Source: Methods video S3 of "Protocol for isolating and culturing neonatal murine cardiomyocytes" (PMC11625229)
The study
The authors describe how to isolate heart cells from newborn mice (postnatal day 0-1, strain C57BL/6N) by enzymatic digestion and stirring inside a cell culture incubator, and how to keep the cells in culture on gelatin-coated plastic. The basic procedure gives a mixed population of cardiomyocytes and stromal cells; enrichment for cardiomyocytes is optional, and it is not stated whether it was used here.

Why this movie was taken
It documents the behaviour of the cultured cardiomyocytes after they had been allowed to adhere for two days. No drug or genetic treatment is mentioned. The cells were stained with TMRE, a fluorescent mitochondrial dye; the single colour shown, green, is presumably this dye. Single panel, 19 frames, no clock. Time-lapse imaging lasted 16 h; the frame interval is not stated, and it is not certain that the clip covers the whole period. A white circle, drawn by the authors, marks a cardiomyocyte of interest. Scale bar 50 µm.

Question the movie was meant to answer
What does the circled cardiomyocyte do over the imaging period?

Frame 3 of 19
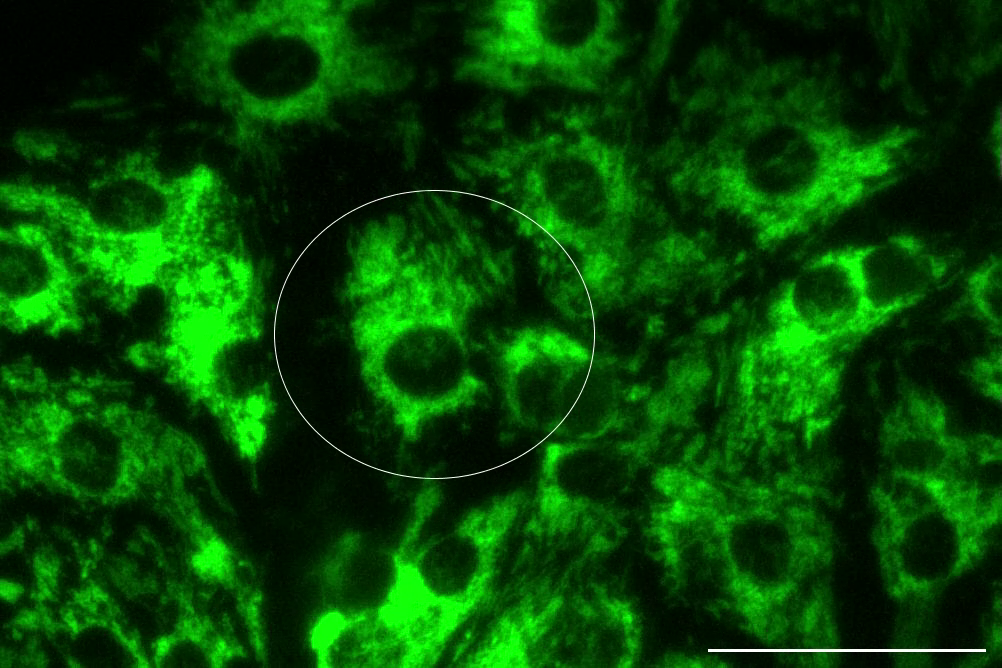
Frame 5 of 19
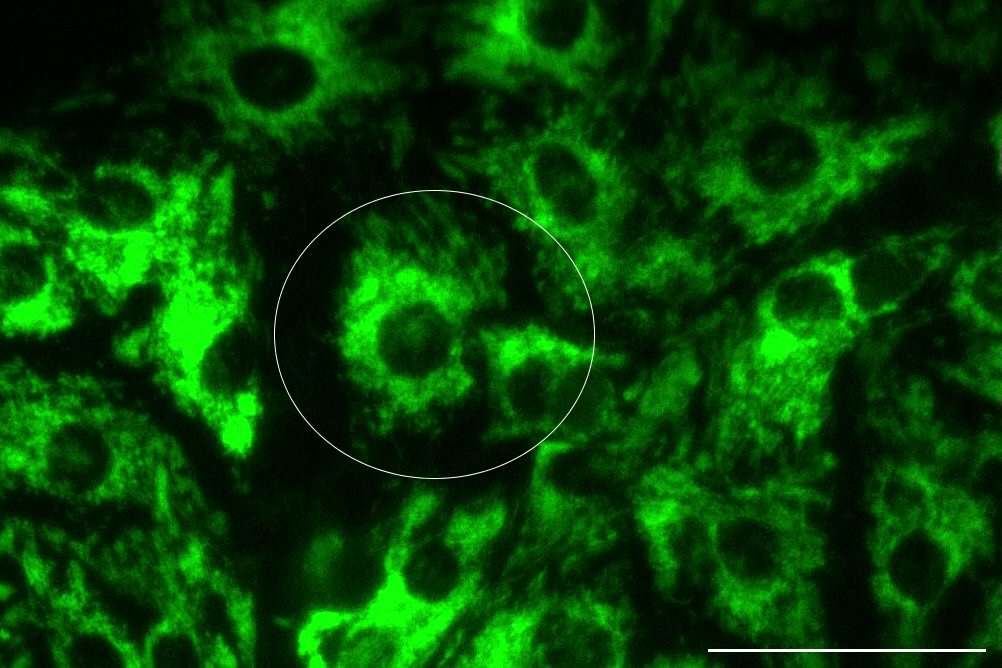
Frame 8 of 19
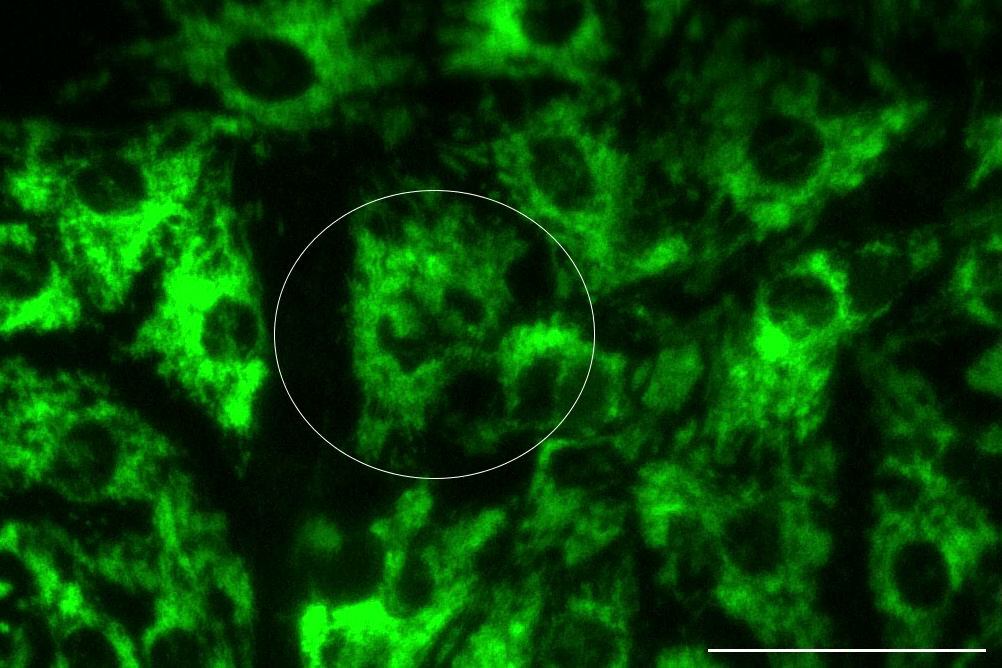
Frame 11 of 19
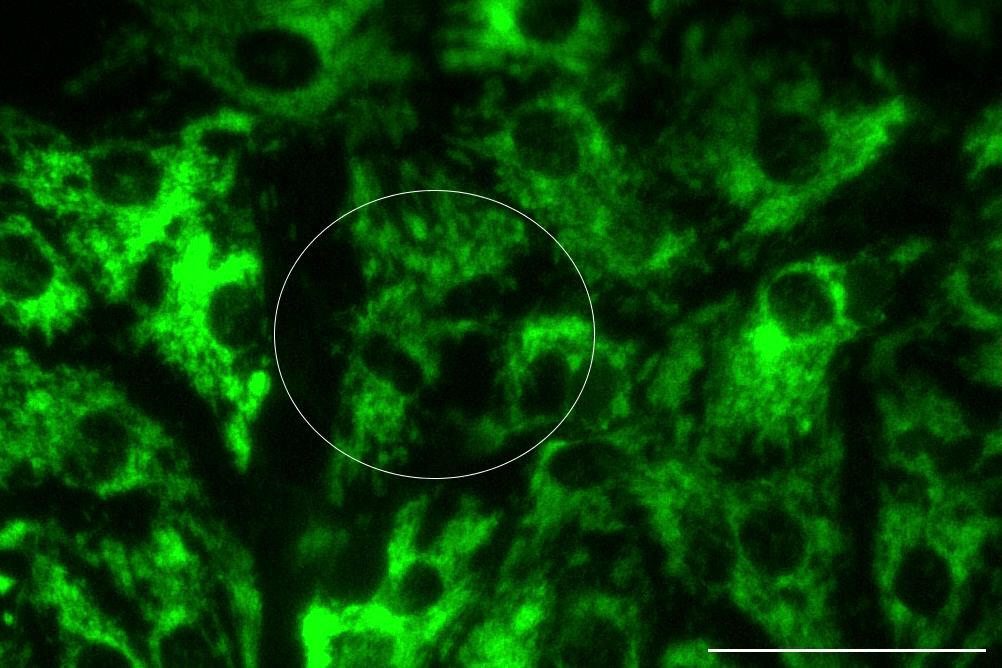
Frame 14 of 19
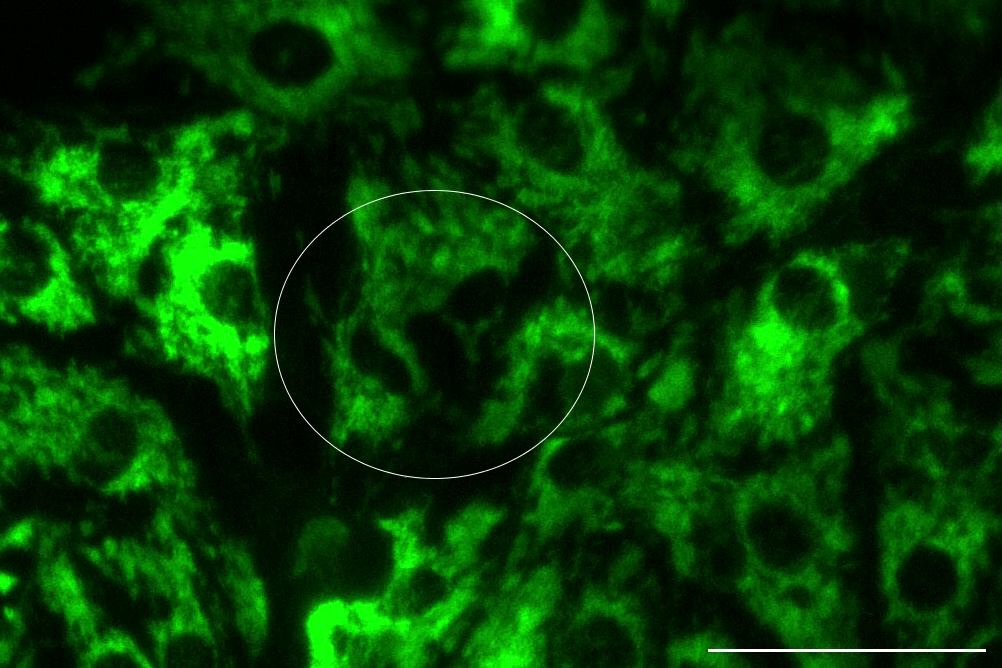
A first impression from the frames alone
A spread cardiomyocyte passes from one nucleus to two without rounding, while its mitochondria go through three textures. Seen: one round dye-excluding nucleus in frame 5 loses its border in frame 6. The mitochondrial field is smooth and even in frames 6-7. Two dark areas stand apart in frame 8, the mitochondria are coarsely clumped in frames 9-10, and they become finer again from frame 11 as smooth oval nuclei appear. The cell stays spread in every frame. Established: mitochondria are commonly fragmented and dispersed in mitosis and refuse at exit, and most adherent mammalian cells round up. Inference: this is mitosis, and the coarse clumps appear after separation of the dark areas rather than at nuclear breakdown. That suggests a distinct late step of mitochondrial regrouping, perhaps pushed by the returning contractile or microtubule array. Focus change could exaggerate the clumping, and brief rounding between frames would be missed.

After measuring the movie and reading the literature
Heart cell splits its nucleus while staying flat
One newborn-mouse heart cell goes from one nucleus to two while staying spread out, and its mitochondria blur into an even field and then become blotchy again as the nuclear areas part.

What is untested comes first. This is one division in one cell, in one colour. The clip has no DNA, membrane, height or cytoskeletal signal, so mitotic stage, cytokinesis and cause are inferred.

The circled cell nevertheless divides its nucleus convincingly. It has one sharply bounded nucleus to frame 5, no border in frame 6, a dark strip in frame 7, two curved dark areas in frame 8, and two smooth ovals by frames 10-13. The mitochondrial footprint does not contract: 838 µm² in frame 5, 944 in frame 8, then elongation. Rounding in height, or briefly between frames, is not excluded.

Of the three mitochondrial textures, two are measurable. Clump-scale contrast is low in frame 7 and rises by frame 9 in 4 of 4 boxes in the cell, by more than in any of 45 non-overlapping boxes elsewhere. A field-wide focus shift cannot cause this, since the field as a whole became less sharp and blur lowers the measure. Three results cut against a special clumped state. First, compared with the cell before division, clumping is clearly higher in only two of three overlapping upper boxes and is lower in the lower field. Second, fine contrast in the upper cell also rose against the field, as it would if the cell had been thicker in frames 6-7 and then flattened. Third, the alignment measure gave no support to myofibrils as the driver. The described refinement from frame 11 is a focus change: fine contrast rises across the field, while clump contrast in the cell stays within control range.

So the reader is right about mitosis and about when patchiness appears. A distinct late regrouping step is not supported. The simpler view is a smooth mitotic phase followed by recovery of structure. Published timing fits: sarcomere order returns in late telophase in neonatal rat cardiomyocytes, and mitochondria elongate in telophase/cytokinesis in other cells.

The authors report the cell as dividing; the passages found do not mention texture or rounding. All four figures were opened and none shows it; neither other movie can test it. The nearest paper opened, PMC4558647, already shows P1 mouse cardiomyocytes dividing their nuclei while spread and becoming binucleated. A dim zone between the two parts late in this movie leaves binucleation or division open. What is left as new is a timing detail from one cell. A DNA reporter with z-stacks every few minutes would decide between regrouping and a change in height.

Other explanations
1. Local change in cell height or focus. A field-wide focus shift cannot cause the f7-to-f9 rise: controls lost fine contrast (median 0.81) and blur lowers clump contrast. But fine contrast in the upper boxes rose against the field (1.12, 1.03, 1.07; 0-1 of 45 controls as high), which is what a cell that was thicker in f6-7 and flattened by f9 would also give. That would mean partial rounding in height. About 30% as main cause of the smooth stage.
2. A distinct late regrouping step with its own driver (contractile, microtubule or actin). For: onset after the dark areas part. Against: lower field does not exceed its pre-division level, fading is within control range, no cytoskeletal label, n = 1. About 12%.
3. Nuclear folding, overlap of cells, or pre-existing binucleation. Against: border clean for five frames, then lost, then two curved bodies. About 5%.
4. Dye loading, bleaching or potential. Brightness peaks at f3-4 and declines across the field; this would not give contrast outside the controls. About 5%.
5. Brief rounding between frames. If 18 intervals span 16 h (not stated), gaps are about 53 min; f6 and f7, both without nuclear border, are spread. About 10%.
6. Not a cardiomyocyte: identity rests on the authors' label. About 10%.
(Items 3, 5 and 6 are not exclusive of the others.)

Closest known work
Nearest, opened: PMC4558647 (passages). P1 mouse cardiomyocytes filmed live; some divided the nucleus while well spread and attached, without changing shape, and became binucleated, as favoured by rigid substrate; those completing cytokinesis rounded. Same: spread cell, one nucleus to two. Differs: tdTomato reporter, no mitochondrial texture in passages read. What is left as new: only the timing of the smooth and patchy mitochondrial stages, in one cell.
Also opened by passages: PMC4467976, sarcomere disassembly and reassembly in neonatal rat cardiomyocyte mitosis; same timing, no keyword match on mitochondria. PMC8880351, iPSC cardiomyocytes with rolled-up shape in M phase; differs from the flat footprint here. PMC8595210 (review), fragmented mitochondria through anaphase and elongation in telophase/cytokinesis. PMC4812650, mitochondria moving to the equator after anaphase onset in HeLa. PMC4538849, Miro/Cenp-F spreading in cytokinesis. PMC8186483, clumped mitotic mitochondria in Myo19-deficient HEK cells. PMC11076292, actin wave and clustered mitochondria. The Nature 2021 actin-cable paper, likely relevant, could not be opened.

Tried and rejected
Whole-box band contrast: the white circle lies in the cell box and dominates. Autocorrelation width: did not separate the stages. Structure-tensor coherence: no clean loss and return of alignment. Automatic dark-body segmentation: merged nuclei with gaps, so positions are by eye. A check returned nothing and was rerun as a check. The clumping claim was then retested against 45 non-overlapping boxes and against the cell's own frames 1-5, which narrowed it. My earlier statement that the clumps fade slowly is withdrawn: later ratios lie within control range.

